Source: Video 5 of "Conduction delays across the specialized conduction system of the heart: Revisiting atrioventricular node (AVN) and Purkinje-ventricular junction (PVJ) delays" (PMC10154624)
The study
The authors perfuse excised rabbit hearts, cut them open, and image electrical activity in the atrioventricular node region, Purkinje fibres and ventricular muscle. Blebbistatin reduces movement.

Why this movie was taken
It accompanies recordings over a free-running Purkinje fibre anchored to trabecular muscles, in the right ventricular apex of a structurally normal heart. The voltage-sensitive dye di-4-ANEPPS reports membrane potential; activation is taken from the steepest change in fluorescence (dF/dt). One greyscale panel, without printed labels or clock. Whether grey level shows fluorescence or its derivative is not stated, nor is the meaning of the small red square. The camera has 100 × 100 pixels; for this type of mapping the stated field is 4 mm × 4 mm (40 µm per pixel), at 2,000 or 5,000 frames/s. Playback timing is not given.

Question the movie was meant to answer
Where in the field does the electrical signal change, when, and how does it spread?

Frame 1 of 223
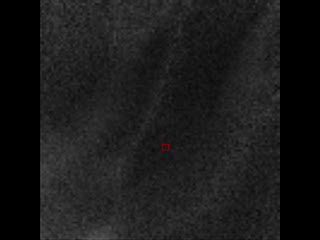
This preparation holds the last stretch of the heart's wiring: a free-running Purkinje fibre that bridges trabecular muscles in the right ventricular apex. Purkinje cells, rich in sodium channels and gap junctions, normally carry the impulse quickly along the strand. It then enters working muscle at Purkinje-muscle junctions, where a thin cable must supply enough current to depolarise a much larger mass of cells; a rabbit ventricular model built on earlier recordings uses 5–8 ms for this handover, against 1–3 ms from muscle back into fibre [PMC12089142]. Di-4-ANEPPS sits in the cell membranes and changes its fluorescence with voltage, while blebbistatin blocks myosin so that contraction contributes little to the signal. The recording can therefore test which tissue depolarises first, fibre or muscle, and which way activation travels.

At this moment most of the tissue is probably at rest between beats: the signal is low and grainy, with no coherent front. One patch at the lower edge of the field is already brighter, so activity may have begun there or just out of view. A faint, thin oblique line flanked by darker bands may be the fibre or its edge, with trabecular muscle on either side, but neither is labelled. Resting brightness is a poor guide to tissue type: each site appears scaled to its own range, so places with a weak signal look brighter and noisier. Only a change over the coming frames can show excitation.

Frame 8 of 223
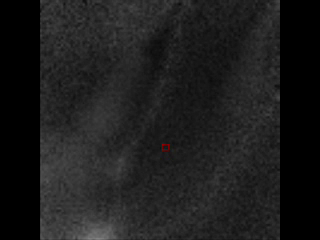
The tissue is beginning to change, led by the patch at the lower edge of the field, which was already the brightest place and rises several times more than the muscle above it. On the same side of the presumed fibre, the broad band alongside it, probably trabecular muscle, and a small spot at the line's lower end brighten gradually, with most of the gain by the latest frame. If brightness follows depolarisation, muscle cells at the lower edge may be starting to fire as sodium channels open, with gap junctions passing current onward. The small spot could be where fibre meets muscle, but that is a guess.

Away from the patch there is no ordered front, and the middle of the line does not brighten clearly, so the movie does not yet show the fibre leading. A narrow zone beside its upper part darkens instead. Uniform depolarisation would not give opposite signs, so slight residual movement, baseline drift or signal processing remains a real alternative.

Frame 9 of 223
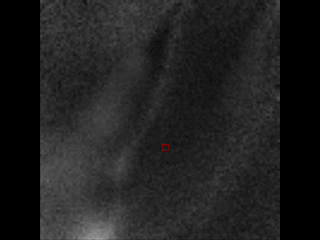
The change is strengthening on the side where it began. The patch at the lower edge brightens most and widens, and the probable trabecular muscle beside the presumed fibre follows. The fibre line itself joins in only at its two ends: the small spot at its lower end gains clearly and its upper stretch gains a little, while its middle barely rises. The middle still stands out as a faint strand, but it did so at rest. The tissue on the far side stays dim.

If brightness follows depolarisation, more sodium channels are probably opening in cells on this side, coupled to one another through gap junctions. The muscle beside the middle of the strand is ahead of the strand, which gives no support to the fibre leading there. The early gain at both ends does not fit a single impulse climbing from below; near-simultaneous activation, or light reaching the line from muscle next to it, would look similar. The narrow dark zone beside its upper part persists, so movement or processing is not excluded.

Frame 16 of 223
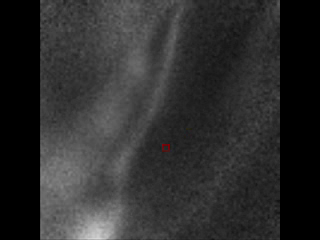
Excitation on this side of the field is still building, and the upper stretch of the presumed fibre has moved ahead of the muscle beside it. By frame 13 the upper stretch and the lower end have gained most, and by frame 16 the strand is continuous to the upper edge, with its middle the last to follow. If brightness tracks depolarisation, this order does not fit an impulse running up the strand from its lower end. The upper stretch also rises faster than the neighbouring near-side muscle, which would fit Purkinje cells or an early muscle margin firing slightly first there. The lead is small, and the dark zone beside it exaggerates the contrast.

Along the middle of the strand, muscle a few tenths of a millimetre away is still ahead, so the fibre as a whole is not seen to lead. The lower patch remains furthest advanced. The far side changes little, perhaps because it is poorly coupled or not yet reached. The dark zone lightens and narrows, so its earlier darkening was not lasting, though movement remains possible. The rise comes in jumps because the movie holds near-identical images, so its steps are not the upstroke's speed.

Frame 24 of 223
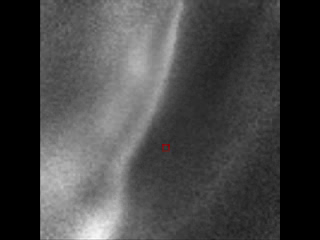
Depolarisation is probably still deepening across the probable muscle and the strand together. Both brighten in two steps, at frames 20 and 24, while the lower patch stays furthest advanced and spreads slightly. No early region fades yet, so these frames cannot tell whether the grey level follows voltage or its rate of change.

The upper strand now outshines its middle and the muscle next to it. Since each site appears scaled to its own range, this means it is further into its upstroke, so activation there is probably slightly earlier rather than later. The neighbouring dark zone has also filled in, however, so a fading artefact could account for part of the difference.

The far side brightens only slightly, leaving a sharp boundary along the strand, and it does so broadly rather than as a front. Light scattered from the active muscle, or muscle deeper down, is a likelier cause than cells firing there. Gap-junction current may be reaching little tissue across the boundary. The strand could also be a trabecula's edge, and scattered light may add to its signal.

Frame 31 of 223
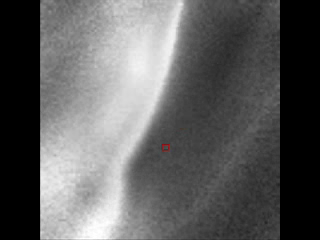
The near-side tissue is now in the steep part of its response. After a pause, the probable muscle and strand brighten together in two large, similar steps, at frames 28 and 31. An accelerating rise is expected once sodium channels open regeneratively, each cell's inward current pushing its neighbours past threshold. An optical upstroke is also smeared because each pixel pools many cells at several depths: in rabbit hearts studied with a related dye it lasted about 10–14 ms, against 1–3 ms by microelectrode [PMC4400155]. The lower patch is close to its own maximum, and the upper strand is not far behind.

The darker gap between muscle and strand fills in, leaving one bright sheet with a sharp edge. That strengthens the possibility that the "strand" is partly a trabecula's margin rather than the Purkinje fibre. On the far side, a thin oblique line roughly parallel to it becomes clearer. It could be the free-running fibre, or another muscle edge, but it rises weakly along with the whole far side, so scattered light is the simpler explanation and gives it no timing of its own.

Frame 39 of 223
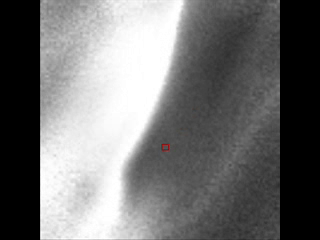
Most of the near-side tissue is now at its peak, with sodium current driving the coupled cells almost together. It brightens in two further steps, at frames 35 and 39. Each site appears scaled to its own maximum, so the brightest level marks when cells there reach their peak rather than how strong they are. The strip along the upper part of the boundary and the upper inner muscle get there first, by about frames 35–39; the outer, upper flank is only partly up. Its dimness therefore points to later activation, not to a smaller signal. The lower end of the strand peaks slightly after its upper part, which runs against an impulse climbing from below, although the whole strip differs by only about a step.

Across the boundary, the rest of the far side has also lifted, strongly beside the line and by about a fifth of its range further away, as expected of light spreading from the bright sheet or from deeper muscle. The clearest extra gain is low down, next to the lower patch, where current may be entering far-side muscle through a connection. The far oblique line strengthens only with its surroundings, so a separate Purkinje response is still unproven.

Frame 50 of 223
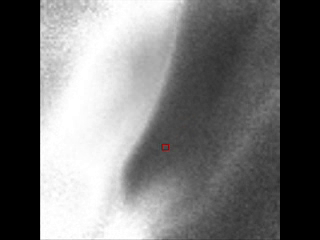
Activation is passing outward and downward through the near-side muscle. The upper inner muscle, next to the margin, starts to dim at frame 43 and fades further by frame 50, while the outer flank and a previously dim spot in the lower muscle brighten. A moving peak of this kind makes dF/dt the likelier display. Cells that fade would then be finishing their upstroke, not repolarising, while gap-junction current brings later cells to threshold. If it is voltage, unusually early repolarisation or movement would be needed. The earliest peak lay along the upper stretch of the presumed fibre, about a step (0.2–0.5 ms if each step is one camera frame) before the muscle beside it, and muscle about 1 mm away followed within another two steps or so. Excitation may therefore have reached this muscle at or near the fibre's upper stretch, but so short a lead lies close to the limits of filtering and light scatter.

Across the boundary, the lower tongue brightens and widens even as the upper inner muscle fades, favouring real excitation there, although light scattered from the still-bright lower muscle remains possible. The far oblique line and the tissue at the red square show no clear response of their own.

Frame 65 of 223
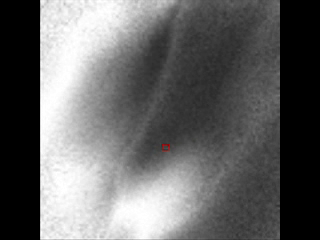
Activation is now leaving the upper inner muscle and moving into two later regions. The muscle beside the margin fades most of the way back to its starting level, and the fade spreads outward and downward while the far outer corner brightens. Across the boundary, the lower tongue brightens and advances toward the red square as much of the neighbouring near-side muscle dims. Scattered light alone would have dimmed with its source, so these cells are probably firing, recruited by gap-junction current from below, where the tongue joins the lower near-side patch.

This strengthens the dF/dt reading: cells past their upstroke give little signal while still depolarised. If each brightness step is one camera frame, the interval lasts only about 1–2 ms, far too short for normal ventricular repolarisation.

The presumed fibre again appears as a thin line with darker tissue on both sides. It need not be firing: the line was also slightly brighter than its surroundings at rest, and sitting between the two bundles it collects light from both, so its faint brightness is no evidence of late activation. The far oblique line shows no clear response.

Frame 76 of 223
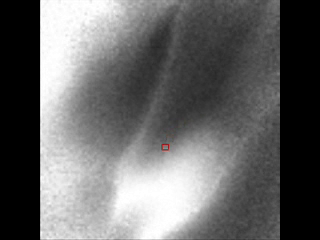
The wave is now invading the muscle across the boundary, while the near-side muscle finishes its upstroke. The lower tongue brightens and widens upward and outward, with the largest gain in the latest frame, and reaches the edge of the red square. Behind it, a small area near where the tongue entered begins to dim. A bright leading zone followed by fading fits a travelling dF/dt peak, with gap-junction current bringing cells ahead to threshold. Meanwhile the lower near-side muscle dims, leaving a sharp edge against the tongue, so the two are probably separate bundles.

The presumed fibre's lower part also brightens, joining the tongue, and its middle gains slightly. The near-side tissue right beside the lower line gains too, and less with distance, which is what light spreading from the tongue would give. Late entry from muscle into fibre is possible, but nothing here requires it.

The tongue's outer side now ends along the far oblique line, with dark tissue beyond it, so that line is probably a bundle edge rather than a separate Purkinje fibre.

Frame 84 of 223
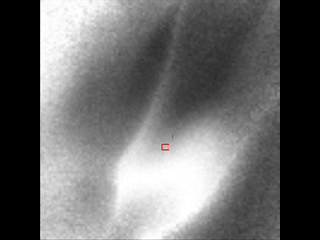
Activation keeps travelling through the far-side muscle as a pulse: cells at the front are firing while those behind complete their upstroke. In two steps the bright zone advances past the red square by roughly 0.3 mm, and the dim area near its entry widens. If the stated field applies and each step is one camera frame, that is about 0.3 m/s at 2,000 frames/s or 0.8 m/s at 5,000, against the 0.5 m/s that other workers take for rabbit ventricle [PMC4400155]; either is plausible for gap-junction spread along working muscle.

The presumed fibre's lower part brightens strongly and its middle clearly gains, while its upper part hardly changes. The near-side muscle is still dimming overall, so it is not the source of this gain, but the tongue can be: tissue on the near side of the line brightens in step with it, falling off over a few tenths of a millimetre. The fibre brightens only slightly ahead of the far-side muscle, so fast Purkinje conduction is not evident.

The near-side outer flank is also fading, leaving its late activation mainly in the far upper corner.

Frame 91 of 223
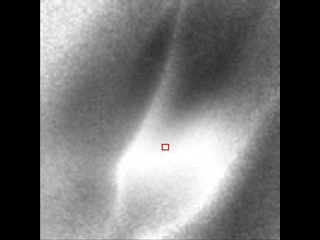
Activation is still climbing through the far-side muscle, and the pulse now extends further up the presumed fibre. The bright zone steps forward at frames 88 and 91, and its trailing edge follows as the dim area near the entry enlarges. Cells there have probably finished their upstroke while gap-junction current brings those ahead to threshold. The brightest zone only now covers the red square, so at frame 84 just its blurred leading edge had passed.

The front is notched: it reaches ahead along the fibre and along the outer muscle, with dimmer tissue lagging between. The fibre arm gains more ground than the muscle front, roughly 0.5 mm against 0.3 mm, which suggests faster conduction along it, although its flared base could be muscle at the fibre's insertion, and scattered light blurs the edge. Its uppermost part barely changes, so entry from below remains the better reading. The near-side upper corner is now fading, its late activation nearly complete.

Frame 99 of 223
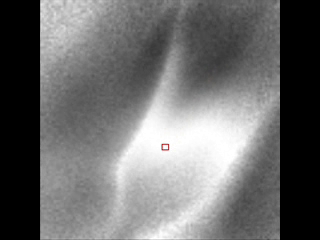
The pulse is moving deeper into the far-side muscle and up alongside the presumed fibre. It advances in two steps, at frames 95 and 99, while dimming spreads upward from the entry until the trailing edge nears the red square. Cells there have probably passed their fastest depolarisation, as gap-junction current brings those ahead to threshold.

The arm beside the fibre moves up roughly 0.7 mm, at least twice the 0.2–0.35 mm gained by the front in the middle of the muscle. That fits faster conduction along it, but the arm widens into a wedge on the far side of the thin line. Part of it may therefore be muscle running with the fibre, which weakens its use as a Purkinje signal. The topmost stretch still barely changes.

Both margins of the bundle stay brighter than its faded interior. Edge cells may activate later, or light from the tissue across each margin may mix in. The near-side upper corner keeps fading.

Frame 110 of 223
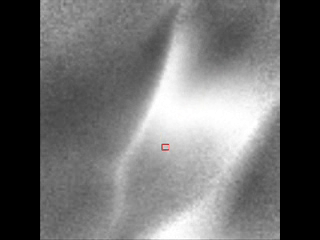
The excitation pulse has now swept past the red square and continues up the far-side muscle. Over three steps the front gains roughly 0.4–0.6 mm as the trailing edge passes the square, leaving dimmer tissue behind. Cells near the square have been above half their peak for about ten steps, or 2–5 ms if each is one camera frame: right for an optical upstroke that pools many cells, far too brief for an action potential, so dF/dt remains the likelier display.

The arm beside the fibre brightens almost to the upper edge and broadens, gaining roughly 0.9 mm, again well ahead of the muscle front. This keeps alive the idea of a faster path along that margin, in Purkinje cells or in muscle aligned with the fibre, though the breadth of the arm favours muscle. The fibre's lower stretch dims along with the adjoining muscle, consistent with a wave climbing from below.

Meanwhile a patch at the lower outer margin brightens and spreads well behind the front. It is probably late-recruited neighbouring muscle, reached by a slower or indirect route, although slight movement at that edge could contribute.

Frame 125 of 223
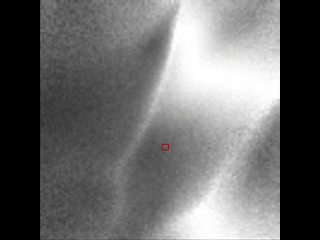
Activation is now closing in on the last quiet pocket of the far-side muscle, as a front tilted so that the fibre side leads. The peak of the pulse climbs roughly 0.7 mm in four small steps, its pace about as before, while the square and the tissue behind it fade towards their starting level. The arm reaches the upper edge and widens into the muscle, so the pocket shrinks and lightens. Next to the fibre the arm is already dimming while muscle further in is brightest. Cells along that margin therefore probably fire first, by up to about three steps (0.6–1.5 ms if each is one camera frame), and pass current sideways through gap junctions. Purkinje cells or muscle aligned with the fibre could provide the early path; the thin line itself shows no separate pulse.

The lower outer patch leaves the bundle's edge and spreads outward and upward, lighting tissue beyond it. Such travel favours excitation of neighbouring muscle over edge movement, though its route of entry remains unseen.

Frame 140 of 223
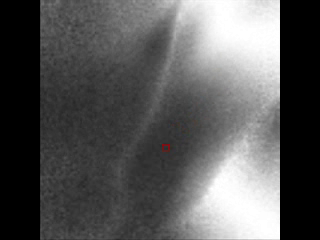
The far-side muscle is now recruiting its last quiet pocket while the cells behind complete their upstroke. The pocket brightens steadily until only a slightly dimmer trace remains at the upper edge, as the trailing edge moves roughly 0.9 mm toward the upper outer corner. The arm beside the presumed fibre dims from the fibre outward, supporting earlier activation at that margin and sideways spread through gap junctions. The order is smooth from the fibre side and from below toward the upper outer corner, so this looks like one tilted wavefront rather than two waves meeting and stopping each other.

The presumed fibre remains a thin line after the adjoining muscle fades, without a pulse of its own. That residual contrast resembles its resting appearance, so this movie still does not separate a Purkinje response from muscle.

The neighbouring muscle beyond the lower margin carries its own travelling pulse: its inner side dims as activation moves outward and upward. This strengthens real excitation over edge movement, and its late timing fits a separate, slower or indirect route.

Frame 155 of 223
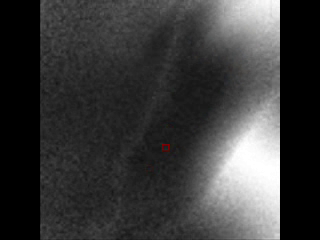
The far-side muscle is now finishing its activation, while the neighbouring muscle beyond its outer margin is still firing. The pulse's trailing edge moves roughly 0.9 mm further, leaving only the upper outer corner bright, and no quiet pocket remains in view. In the neighbouring muscle, the pulse moves upward and outward: a dark spot at the outer edge fills in while the lower part dims. Cells there are probably still passing current ahead through gap junctions.

Behind the wave, the far-side interior becomes slightly darker than before. A negative dF/dt from early repolarisation could do this, but the near side dims too, so a baseline or display shift is possible.

The presumed fibre also loses most of its contrast, especially in its upper part. The line stays a little brighter than the muscle beside it until both bundles have faded, as a strip collecting light from both sides would. It shows no late pulse of its own, so this is not evidence of activation passing from muscle into fibre.

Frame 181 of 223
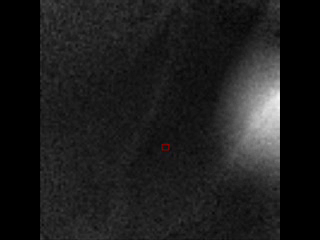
The far-side muscle has finished its upstroke, and the last activation in view is collapsing toward the outer edge of the neighbouring muscle. The upper outer corner fades steadily to dark, while in the neighbour the trailing edge climbs roughly 1.8 mm along that edge over seven steps. Part of this retreat is the pulse weakening; its peak has moved by nearer 0.2 mm per step, about 0.4 m/s at 2,000 frames/s or 1.0 m/s at 5,000, so the slower camera rate is the easier fit to working muscle. The leading side hardly advances, and the pulse falls sharply at the latest frame, so the wave is probably leaving the field sideways or running out of excitable cells. The gap between the two fading regions never brightens strongly, giving no clear sign that they merged.

A little extra darkness follows the pulse, clearest in the lower outer muscle. That favours a small wave-linked negative dF/dt, from a brief early repolarisation or filter undershoot. The upper far-side band is dark too, but it was also among the darkest tissue at the start, so most of that is probably a steady difference.

The presumed fibre keeps only a faint trace, without a pulse of its own.

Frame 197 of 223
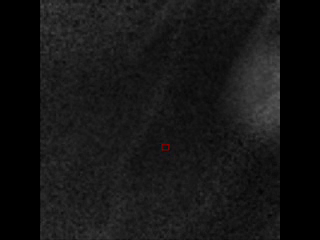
The last excitation in view is running down: muscle beyond the outer margin is completing its upstroke, and no new tissue is recruited. Its pulse falls to a faint glow in about four steps, or 0.8–2 ms if each is one camera frame. In cells past their upstroke, sodium channels inactivate, so dF/dt falls while the membrane probably stays depolarised.

The lower trailing edge still retreats upward by roughly 0.5–0.7 mm, but the inner and upper limits hardly move. All these cells had passed their peak by about frame 174, one after another on the way up, so this is the tail of the travelling pulse after its front has reached the edge of the view; it does not mean that the final cells fired together.

Darkening follows the retreating edge into tissue that was bright at frame 181, again favouring a wave-linked negative dF/dt, though filter undershoot remains possible. Tissue activated earlier does not relight, as expected if it is still refractory, and the presumed fibre stays a faint line without a pulse.

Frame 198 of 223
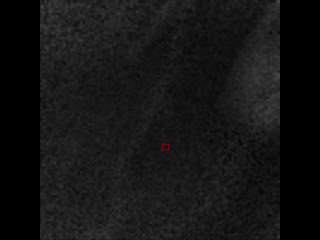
The last active muscle, beyond the outer margin, is completing its upstroke, and no new cells are recruited. In this single step its remaining glow loses nearly half of its strength while its outline hardly moves, and a weak remnant persists at the outer edge. Fading in place is what the tail of a pulse looks like once its peak has gone by: these cells reached their peak in sequence earlier, and now all lie on the falling side. Excitation turning into deeper muscle could look similar. As sodium channels inactivate, dF/dt falls towards zero, although the membrane itself is probably still depolarised.

Elsewhere nothing relights. The lower outer muscle is darker than it was before its pulse, which fits a brief negative dF/dt or filter undershoot. The far-side interior is also darker than the near side, but it was so in the first frame, so a steady difference in signal strength explains most of that. The presumed fibre is still only a faint line with no pulse of its own.

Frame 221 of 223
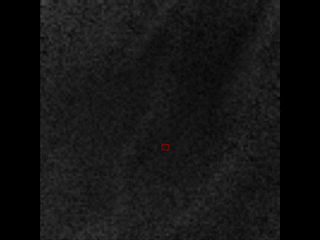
The last muscle in view has finished its upstroke, and activation of this field is probably complete. The outer glow fades almost in place over about three steps, to frame 209, and then merges into the grain. Nothing relights. The membranes are probably on their plateau, refractory and with little dF/dt. If each step is one camera frame, the whole movie spans only about 12–30 ms, too short for ventricular repolarisation to have restored this quiet look.

The lower outer muscle, darkened behind its pulse, lightens again by about frame 217, so that dip was transient. Recovery within roughly 1–2.5 ms seems fast for early repolarisation and makes filter undershoot somewhat likelier. The upper far-side band stays dark, as it was at the start, which points to a steady difference there.

Overall, activation ran from near-side muscle to far-side muscle and then its outer neighbour. The presumed fibre remains a faint line; its upper stretch peaked very slightly before the near-side muscle, but its role as a leading path is unproven.

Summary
In ventricular muscle, sodium current depolarises each cell and gap junctions pass current to the next; Purkinje fibres normally deliver the impulse to it. Here three muscle regions, probably separate bundles, fire in sequence. On the near side a patch at the lower edge is already rising at frame 1; the rest follows from frame 8 and peaks first along the upper stretch of the fibre line (about frames 35–39), then outward and downward, its outer upper corner last (about frames 75–80). From about frame 50, a pulse enters the far side low down, crosses the red square around frames 84–110, reaches the upper outer corner by about frame 145 and is gone by about frame 181. Muscle beyond its outer margin fires from about frame 110 and fades by frame 209. Each region brightens and then fades, so the grey level is probably dF/dt, marking upstrokes rather than whole action potentials; each site appears scaled to its own maximum, so brightness shows timing, not strength. If each brightness step is one camera frame, everything lasts about 12–30 ms. The presumed Purkinje fibre stays a thin line whose signal is largely a blend of the bundles on either side.

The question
The movie answers this largely. The signal changes first in near-side muscle (frames 1–39), then in the lower far side (50–76), then upward across it (84–155), and finally in the outer neighbour (110–209). Frames 39, 84 and 140 show this order best; frames 1 and 221 bracket it as nearly quiet. Within the near side, peaks spread from the upper fibre line outward and downward. At the lower edge, peak times pass without a large jump from the near-side patch into the far side, so that is the likeliest route across. The far-side wave moves about 0.16–0.2 mm per step: 0.3–0.4 m/s at 2,000 frames/s or 0.8–1.0 m/s at 5,000, where other workers take 0.5 m/s for rabbit ventricle [PMC4400155]. The order of regions is secure, but absolute times are not, because playback is unstated. The route into the outer neighbour and the fibre's role remain unresolved.

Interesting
First, the near and far sides touch along the fibre line, yet the upper far side fires about 70–90 frames after its neighbour (perhaps 4–12 ms). Poor coupling across the boundary, with entry only from below, could explain this. I am fairly sure of the delay, not the cause. Pacing each side and staining connexin-43 and collagen would test it.

Second, the far-side front is notched, with an arm running ahead beside the fibre (frames 84–125) by up to about three steps, before activation spreads inward as one tilted front. Purkinje cells or aligned muscle could carry it, perhaps backwards from muscle into fibre. Confidence is good for the shape and low for the cell type. Microelectrodes, or cutting the fibre and remapping, could decide.

Third, the strip along the upper fibre line peaks about one step (0.2–0.5 ms) before the near-side muscle beside it. This could be the fibre or its insertion delivering the beat, or simply an early muscle margin; filtering and light scatter are of similar size, so confidence is low. In another movie of the same study, labelled as recorded before a Purkinje branch was cut, thin branches light up clearly before the muscle, so the method can show a leading fibre. That pattern is absent here. Faster mapping, and contactin-2 staining for Purkinje cells, would help.

